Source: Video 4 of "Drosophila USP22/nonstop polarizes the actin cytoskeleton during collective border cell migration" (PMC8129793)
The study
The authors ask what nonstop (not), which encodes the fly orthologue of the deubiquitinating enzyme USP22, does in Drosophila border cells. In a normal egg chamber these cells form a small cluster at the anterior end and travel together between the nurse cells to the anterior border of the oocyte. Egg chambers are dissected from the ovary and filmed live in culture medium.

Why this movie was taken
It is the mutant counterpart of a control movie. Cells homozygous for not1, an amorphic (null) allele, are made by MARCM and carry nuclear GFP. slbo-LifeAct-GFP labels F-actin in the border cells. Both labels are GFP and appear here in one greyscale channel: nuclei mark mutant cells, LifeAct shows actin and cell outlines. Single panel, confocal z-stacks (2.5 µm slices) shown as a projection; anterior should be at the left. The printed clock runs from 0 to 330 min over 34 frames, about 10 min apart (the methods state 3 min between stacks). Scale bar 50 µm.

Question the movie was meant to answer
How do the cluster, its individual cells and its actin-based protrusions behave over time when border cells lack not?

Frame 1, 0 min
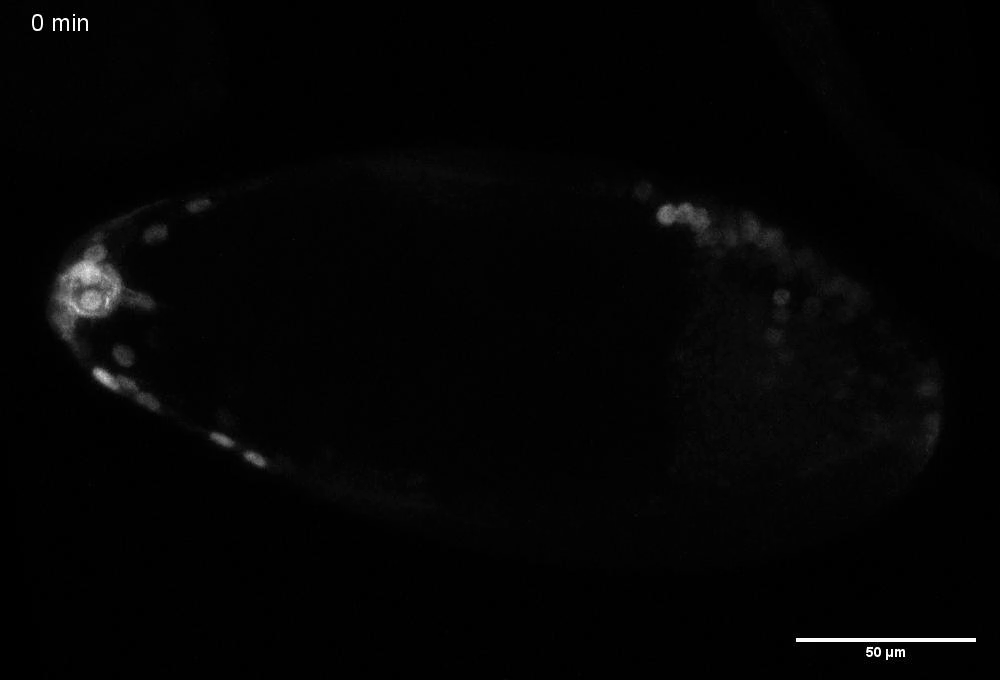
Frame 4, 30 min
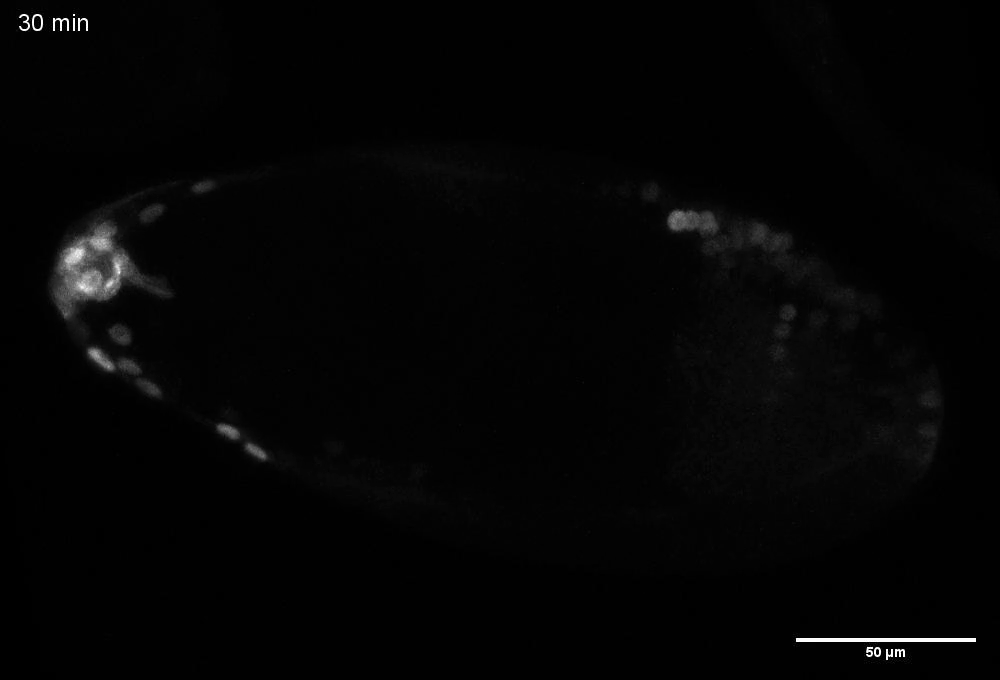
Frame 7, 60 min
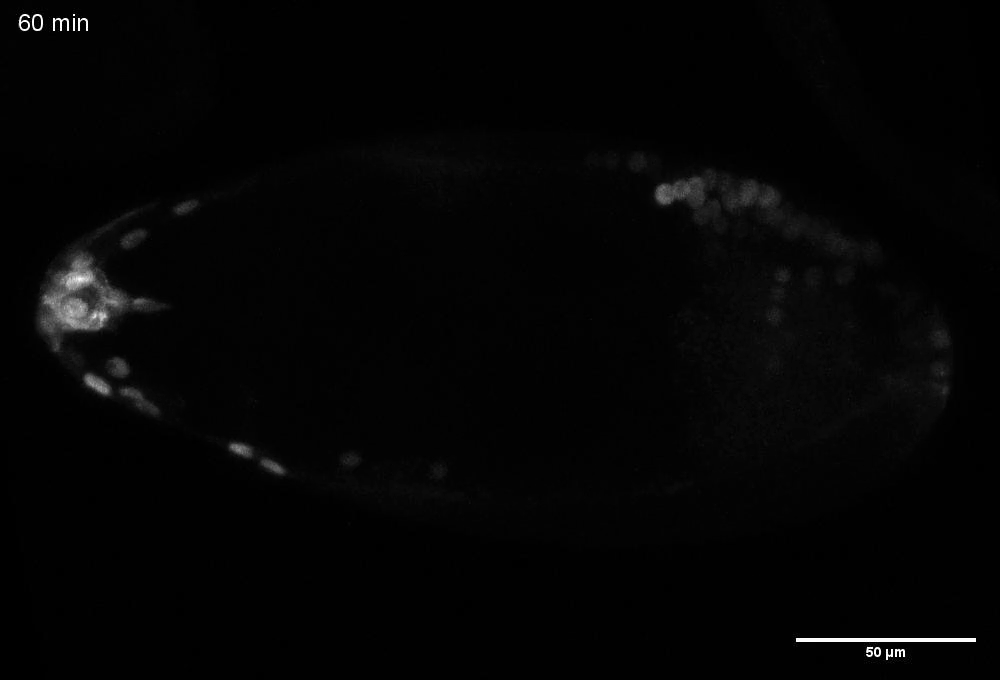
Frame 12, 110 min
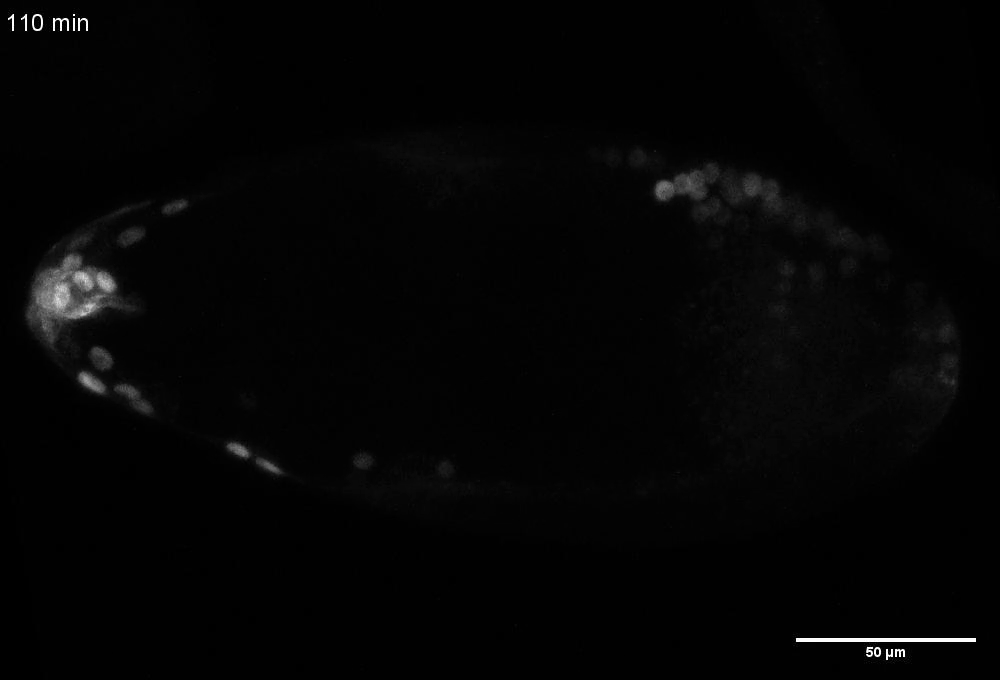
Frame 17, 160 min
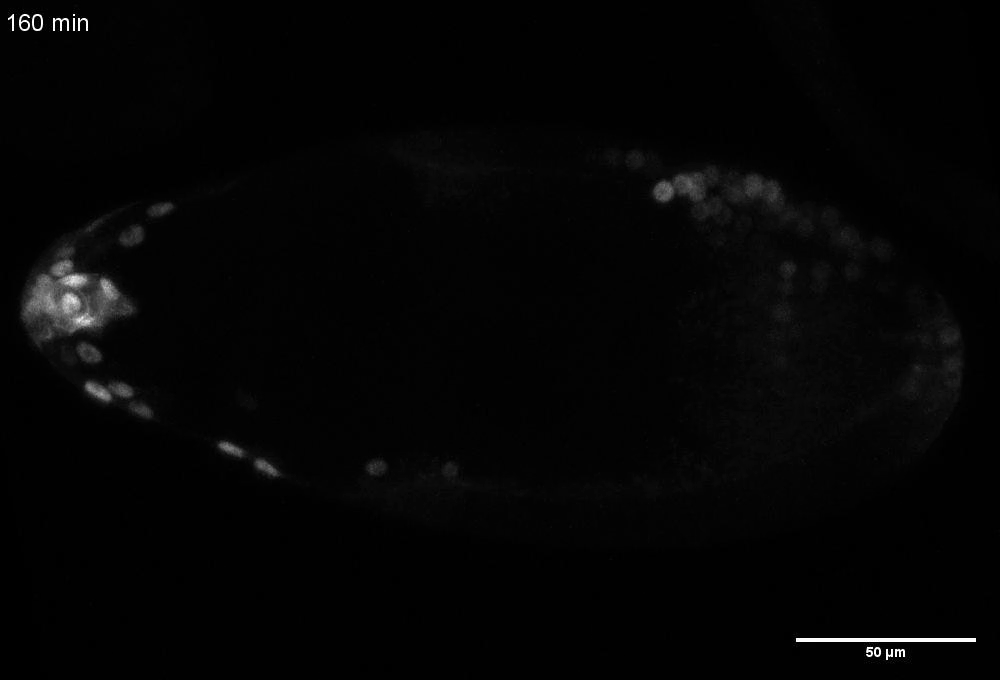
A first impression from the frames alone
The only long-lived protrusion arises where no mutant nucleus is visible, and is lost as a mutant nucleus reaches the front. Seen: from 0 to 70 min one process persists and grows to about 16 µm. No distinct GFP-positive nucleus is visible in its base, even when the base broadens at 40–50 min. Between 80 and 100 min it collapses, while a GFP-positive nucleus moves from the flank to the front. Later processes mostly last for only one to three frames. Background fact: GFP nuclei mark mutant cells, whereas slbo-LifeAct can mark mutant and non-mutant border cells alike. Inference: the lasting protrusion may belong to a non-mutant cell that lost the lead to a mutant cell, so instability could follow the genotype of the leader rather than of the whole cluster. Alternatively, the owner is mutant but its nucleus lies deeper or is hidden by LifeAct. This would affect how mosaic movies are scored.

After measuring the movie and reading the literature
Who owns the mutant cluster's one lasting protrusion?
In one stalled cluster of fly egg-chamber cells, the single longest-lasting forward arm has no bright mutant-marked nucleus at its base and shrinks before a marked nucleus reaches the front, but the one control movie that could be measured shows the same empty base, so the genotype of the arm's owner cannot be told.

The decisive tests cannot be run: there is no depth information, membrane label or second clone marker, so no process can be assigned to a cell. What follows is one cluster, one long process and one collapse.

The stalled not1 cluster starts with a forward process whose narrow part is about 8-12 µm from 0 to 70 min and about 2 µm at 80 and 90 min. Drift, repeated frames and saturation do not explain it. It is the longest run of the movie at the thresholds that keep its faint stalk, though not at the strictest ones.

The first reader proposed that its owner was not mutant and lost the lead to a mutant cell. The base indeed shows no bright nucleus (patch about 100-115, against 138-178 for the nucleus that later takes the front). But inserted nuclei as dim as nearby follicle-cell nuclei mostly disappear there under a maximum projection, and a mutant nucleus set back on the flank is also possible.

The control weakens the inference further. In Video 3 the clones are wild type, yet strong GFP nuclei lie at least 16 µm from the process root in 19 of 19 frames with a clear process; a looser rule leaves 15 of 19 without a blob within 3 µm. An empty base thus arises without mutant cells. Video 1, with all nuclei labelled, could not help because border-cell nuclei are unresolved, and Video 5's processes are unresolved.

The order of events is not as described. The process is gone at 80 min; the marked nucleus reaches the front about 20 min later. A second process then lasts up to four frames. The marked nucleus is beside its root in three and at its base only in the fourth, so my first statement that it lay within 0.3 µm was too strong. A mutant cell probably owns it, but that is inferred. In favour of the reader, the first process did outlast the second, one against one.

The best reading is ordinary exchange of lead cells. Replacement of the extending cell and neighbour exchange are described in wild-type clusters, and a reviewer of this paper asked whether its movies show exchange rather than tumbling. The paper plots protrusions per cluster, after masking nuclei, and not by the genotype of the cell making them. Its Figs 1 and 2 relate migration to mutant fraction in fixed clusters.

What is left is a question, not a finding: whether protrusion lifetime follows the leader's genotype. It needs several mosaic clusters with a second-colour clone marker and z-slices, including control clones.

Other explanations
1. Non-mutant owner (reader's reading): about 30% that the owner is non-mutant, about 8% that genotype also sets lifetime. For: no bright nucleus in the base; not1 clusters are often mosaic and the defect rises with mutant fraction. Against: dim nucleus not excluded; no independent marker; one process; GFP-negative siblings may be heterozygous.
2. Mutant owner, nucleus set back or on the flank: about 35%. For: in f8 the base tapers continuously from the flank near the nucleus that later moves forward, so that move could be the owner's nucleus advancing as its process retracts. Against: no cell boundary visible; V1, the only movie with all nuclei labelled, could not confirm that leader nuclei sit back. I withdraw my earlier statement that GFP nuclei are closer to the root than in the control: the hand-chosen distances were x only, and automatic blobs in V4 mix nuclei and actin.
3. Mutant owner, nucleus dim or deep under LifeAct: about 25%. For: insertion test; soft nucleus-sized patch of about 100-115 in f5-f9. Against: other cluster nuclei are brighter and the patch has no sharp edge.
4. Dark round area beside the ringed central nucleus (f3-f8) is a non-mutant owner's nucleus: under 10%, and included in rival 1. It lies deep, as a polar cell without slbo-LifeAct would (inference); its depth was not measured reliably.
5. Imaging artefact as cause of the collapse: under 5%.
Rivals 1-3 concern ownership and can each hold within the best explanation of the event.

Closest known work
Nearest opened: PMC9519887 (passages). Wild-type clusters before delamination have front extensions up to 18 µm lasting nearly the whole 30-min window, and the extending cell is sometimes replaced by another; extensions are shorter and less persistent in shg-mutant and guidance-deficient cells. Same: long front process, replacement of the extending cell. Differs: no not mutant; no mutant-versus-sibling leaders in one cluster in what I read. Left as new: only an unanswered question, whether lifetime follows the leader's genotype in not mosaics.
PMC5382290 (opened, passages): cells in the lead are later at rear or side; neighbour exchange in 3D. No genotype comparison in what I read.
PMC8129793 (source, opened): same movie, scored per cluster.
PMC6922378 (opened, passages): mosaic border-cell clusters, delay and splitting; no leader lifetimes in what I read.
PMC6718686 (abstract only): Misshapen loss lets non-leader cells protrude.
Classic work on which genotype takes the front was not retrieved; a lead only.

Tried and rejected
- Morphological opening for process length: loses the faint stalk at threshold 45.
- Darkest-point search for a GFP-negative nucleus: escaped the cluster in several frames, not used.
- LoG blob in the base as a dim nucleus: cannot be told from actin.
- Root-to-nucleus distance by x only: misleading for ownership; replaced by 2D distance, which weakened my claim about the second process.
- Automatic 2D blob distance as a V3-V4 comparison: in V4 actin patches pass as blobs, so not used to compare the two.
- V1 as a test of where leader nuclei sit: nuclei unresolved; its printed 50 µm bar also spans only 50 px and makes the chamber look improbably large, so no lengths taken.
- V5 as a lifetime test: processes unresolved.
- Single z-slices: not supplied.

